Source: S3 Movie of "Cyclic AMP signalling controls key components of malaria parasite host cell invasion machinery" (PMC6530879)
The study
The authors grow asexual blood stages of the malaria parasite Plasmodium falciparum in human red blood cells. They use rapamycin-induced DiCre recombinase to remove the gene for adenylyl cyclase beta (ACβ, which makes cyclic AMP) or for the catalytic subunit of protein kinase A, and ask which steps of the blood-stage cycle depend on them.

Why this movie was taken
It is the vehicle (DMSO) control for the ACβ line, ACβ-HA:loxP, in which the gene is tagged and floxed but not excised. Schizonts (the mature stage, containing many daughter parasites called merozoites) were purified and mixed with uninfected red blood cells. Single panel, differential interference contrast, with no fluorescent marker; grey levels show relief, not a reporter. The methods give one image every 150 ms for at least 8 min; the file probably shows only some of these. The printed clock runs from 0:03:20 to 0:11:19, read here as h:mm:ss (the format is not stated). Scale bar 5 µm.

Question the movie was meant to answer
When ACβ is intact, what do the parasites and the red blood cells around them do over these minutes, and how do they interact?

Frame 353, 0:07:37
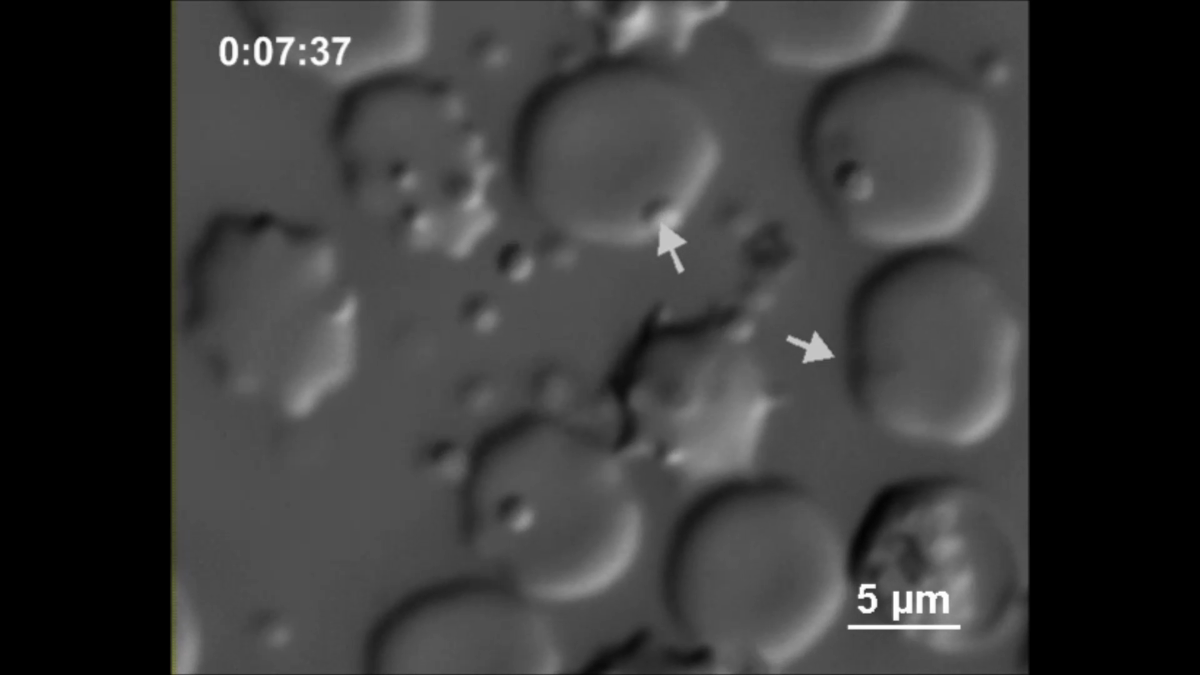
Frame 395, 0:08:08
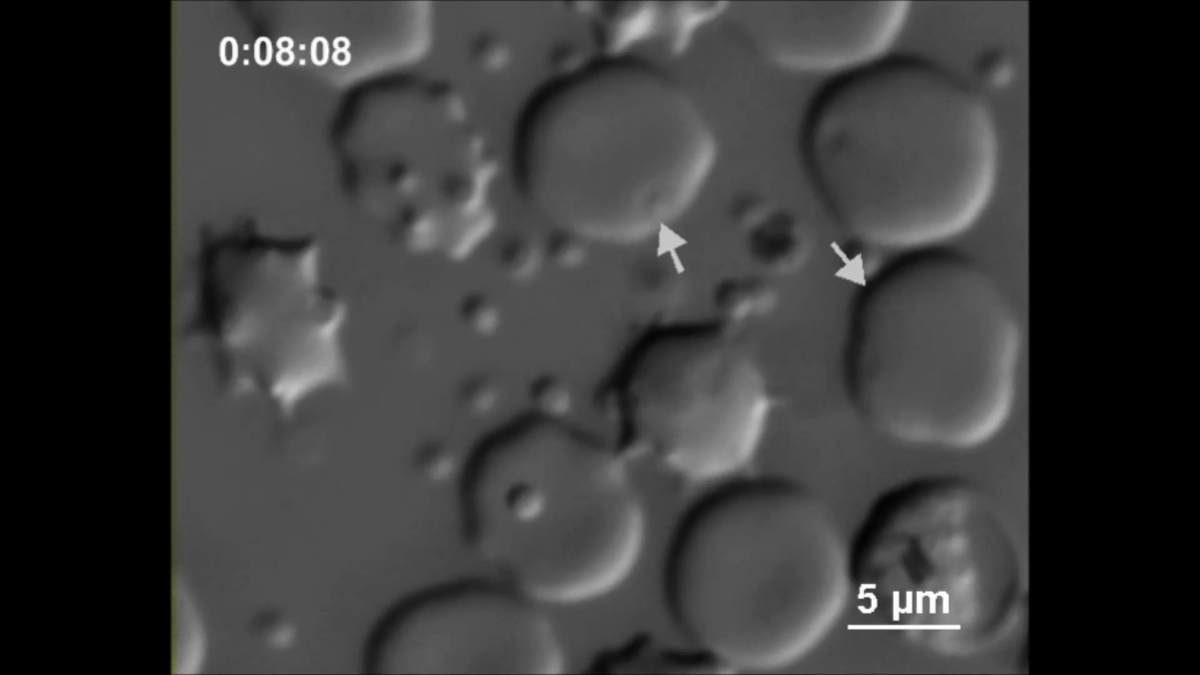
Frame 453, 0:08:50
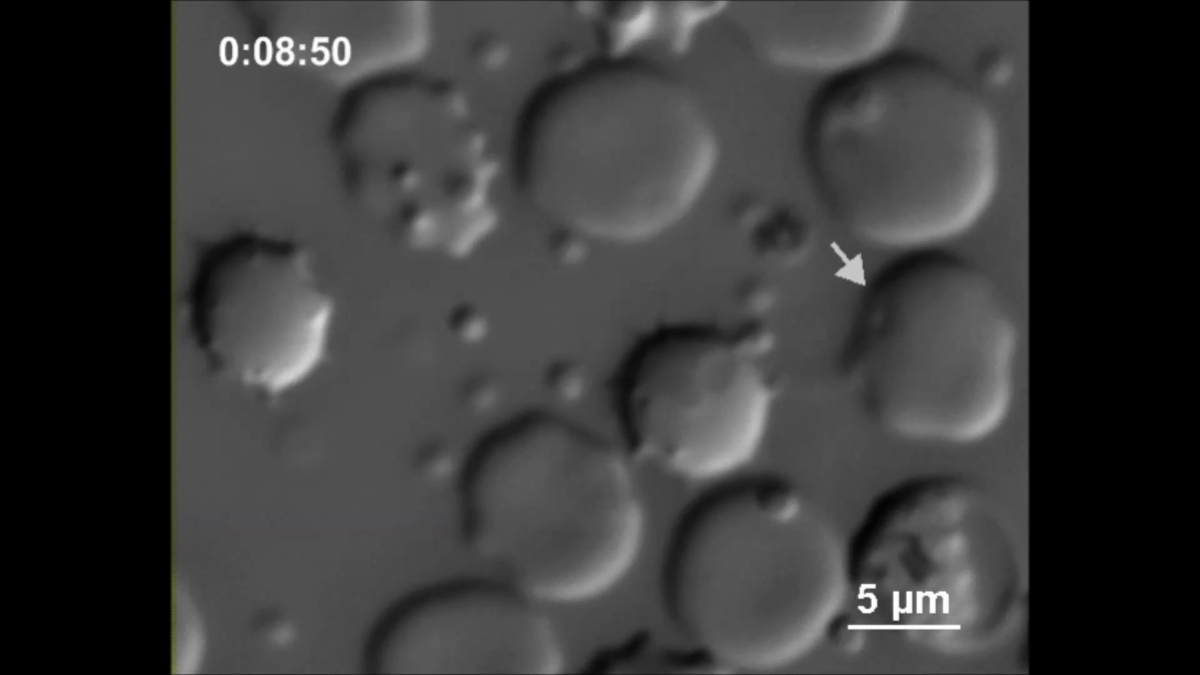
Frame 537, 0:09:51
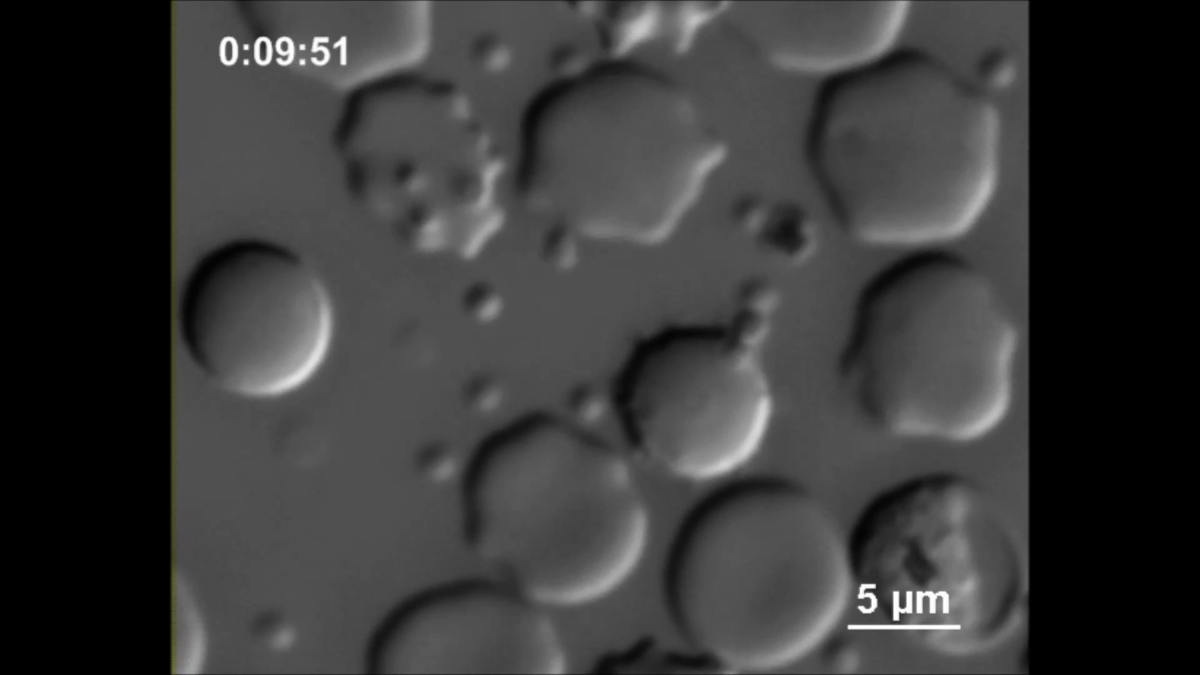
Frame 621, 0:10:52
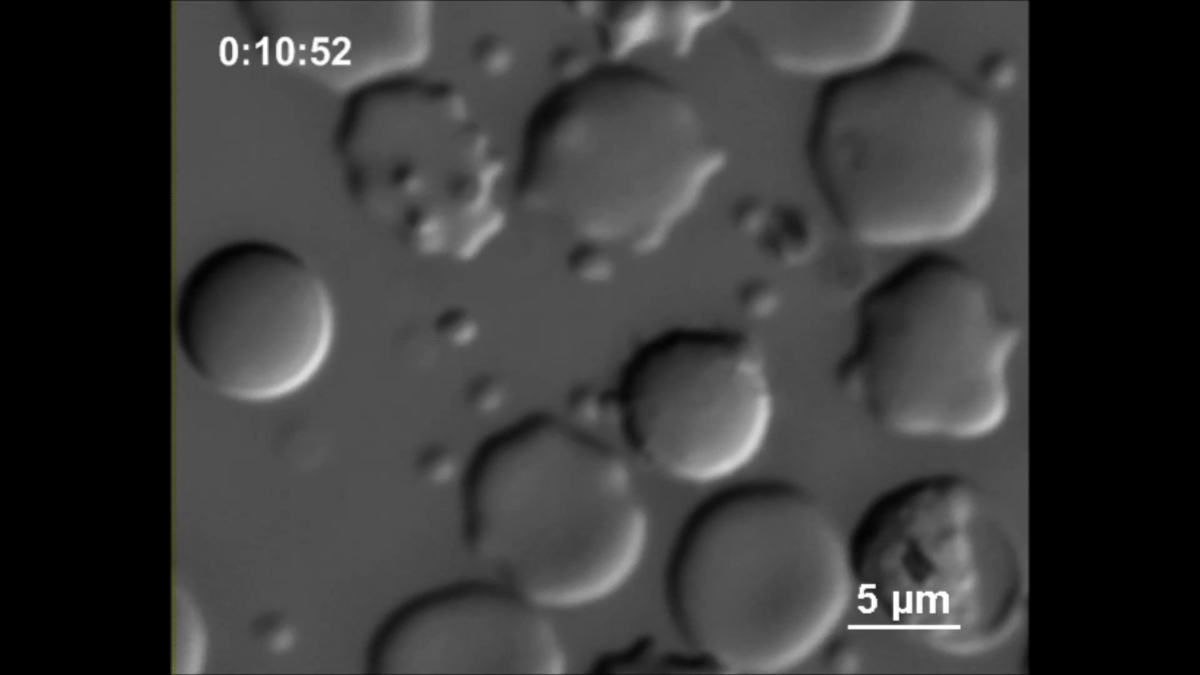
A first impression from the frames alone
A red cell with no proven parasite goes from disc to spiny echinocyte to smooth sphere in about two minutes, then seems to keep swelling. Seen: the left cell is still a disc at 0:07:14. It is spiny by 0:07:40-0:07:55, round with short spines at 0:08:35-0:08:50, and a spine-free sphere by 0:09:16. Its outline then looks wider at 0:10:11-0:11:19 than at 0:08:50, as it slides slightly. The probably invaded central host becomes rounded earlier but keeps small protrusions and shows no clear widening. Established: a red cell turning into a sphere has lost membrane, gained volume, or both; only volume gain should widen a sphere. Inference: a merozoite that gripped and discharged into the membrane without sealing entry may have left an ion leak, so the spines' membrane is taken up by swelling. This would be abortive injury heading towards lysis, distinct from the echinocytosis of successful invasion. The notes mention slight widening but do not link it to failed entry. Widths come from small images, and height is unknown.

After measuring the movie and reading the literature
Spiny red cell rounds, widens; entry not excluded
One red cell touched by malaria parasites turns spiny, then into a smooth ball whose outline widens by about 5-10%, but a small body at its rim means a parasite may already be inside, so it is not evidence of a failed, damaging attack.

First, what is missing: volume, leak, lysis and entry cannot be tested in one DIC plane without a dye, and the one indirect test of dilution came out against swelling.

Seen, in one cell: the left red cell is a disc until about frame 341, crenates, and is a smooth ball by about 521-529, some 2.2 minutes later. Its outline then widens: half-maximum rim 6.85 µm at 0:08:50 to 7.26 µm at the end; rim peak 5.94 to 6.55 µm. A vertical chord clear of the image border gives 6.82 to 7.24 µm. A bystander and the central host change by about 1%. The widening is real as a projected outline.

The interpretation needs no entry, a leak, and a course to lysis. None is shown. Merozoites dent the right rim deeply, and a faint body of about 1 µm is then seen there, in the notch during crenation and inside the rim of the ball. At frames 475-523 its contrast is 2 to 9 times that of the mirrored position. I infer that entry is somewhat more likely than not. Against this: the entry itself is not seen, the body fades, the authors do not mark this cell, and the test finds no comparably clear body in two S5 hosts whose entries they do mark.

Other movies do not support a failed-entry signature. In S5, two of two measured hosts with marked entries round up; one becomes fully smooth and widens slightly (6.52 to about 6.70 µm), the other does not widen. In the RAP movies, where the paper reports no invasion, none of four crenated cells widens; these are mutants and mostly still spiny, so the comparison is imperfect. One S6 cell is nearly smooth with a merozoite still outside, so spine loss does not tell entry from failure.

Swelling: a sphere diluting its haemoglobin should lose 15-20% of its interior DIC slope. The left cell's slope did not fall. The test is weak, since the central host's slope fell without widening. Retracted spines or flattening could add width, although some widening follows the smooth stage.

The paper reports spiky shrinking and counts it (Fig 5A); Fig 3 and S2 Fig add no host shape. The idea is in print: Collins et al. 2020 (PMC7723409) describe crenated cells that stay rounded and lyse when mutants fail to seal or enter. PMC8206130 ties rounding to membrane loss at entry. What is left as new is a diameter series of one cell.

Verdict: real shape change and widening in one cell; cause untested; the abortive-injury reading is known in kind and not supported here.

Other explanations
1. Abortive injury, ion leak, heading to lysis (first reader): 0.12. For: real widening; the RAP cells that do not widen are a different genotype and mostly still spiny, so they weaken this rival but do not exclude it; such lysis is published for mutants (PMC7723409). Against: possible internal body; smooth rounding after marked entry; no loss of DIC contrast by 0:11:19; interior slope does not fall; 0 of 4 no-entry cells widen.
2. Invaded, sealed late, slight swelling: 0.12. For: rim body plus widening larger than in S5 host A. Against: slope, no lysis, one cell.
3. Apparent widening from spine membrane joining the rim, flattening on the glass or local tilt: part of the best explanation. For: flat slope, spines vanish in the same minutes, cell slides. Against: width still rises after the rim is smooth (7.06 to 7.26 µm, frames 545-659).
4. Field focus, scaling or border cropping: under 0.05; controls flat, vertical chord agrees.

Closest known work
Nearest, opened in passages: PMC7723409, Collins 2020. ΔSUB2: entry, echinocytosis, cell stays rounded, lysis often within about 14 min. ΔAMA1: no invasion, extensive echinocytosis, rounded form, later haemoglobin loss; put down to a sealing defect. Same: the finding's whole idea. Differs: mutants, lysis seen; here an unexcised control, no lysis. Left as new: only a diameter series of one smooth ball.
PMC8206130, opened in passages: membrane loss to the vacuole makes invaded cells more spherical; echinocytosis also without entry. No late widening in passages read.
PMC4344246, opened in passages: slow shape recovery after AMA1-RON2 block or AMA1 knock-down, suspected resealing defect.
PMC8184214, PMC10113305: search openings only.

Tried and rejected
Focus, drift, duplicate frames, border cropping as cause: rejected. Spine loss as a sign of failed entry: rejected (S5 host A smooth after marked entry). Spine loss as proof of entry: rejected (S6 top cell nearly smooth with a merozoite outside; S3 central host, arrowed, keeps points). First body statistic sat near the search edge and S5 controls reached z 7.8, so it was replaced by the mirror test. Contrast comparison with arrowed S5 parasites: unusable, arrows contaminate it. S5 host A slope fell 0.86 to 0.73 while widening: compatible with dilution there, but the S3 central host also fell (0.86 to 0.77) without widening, so slope is a weak test.

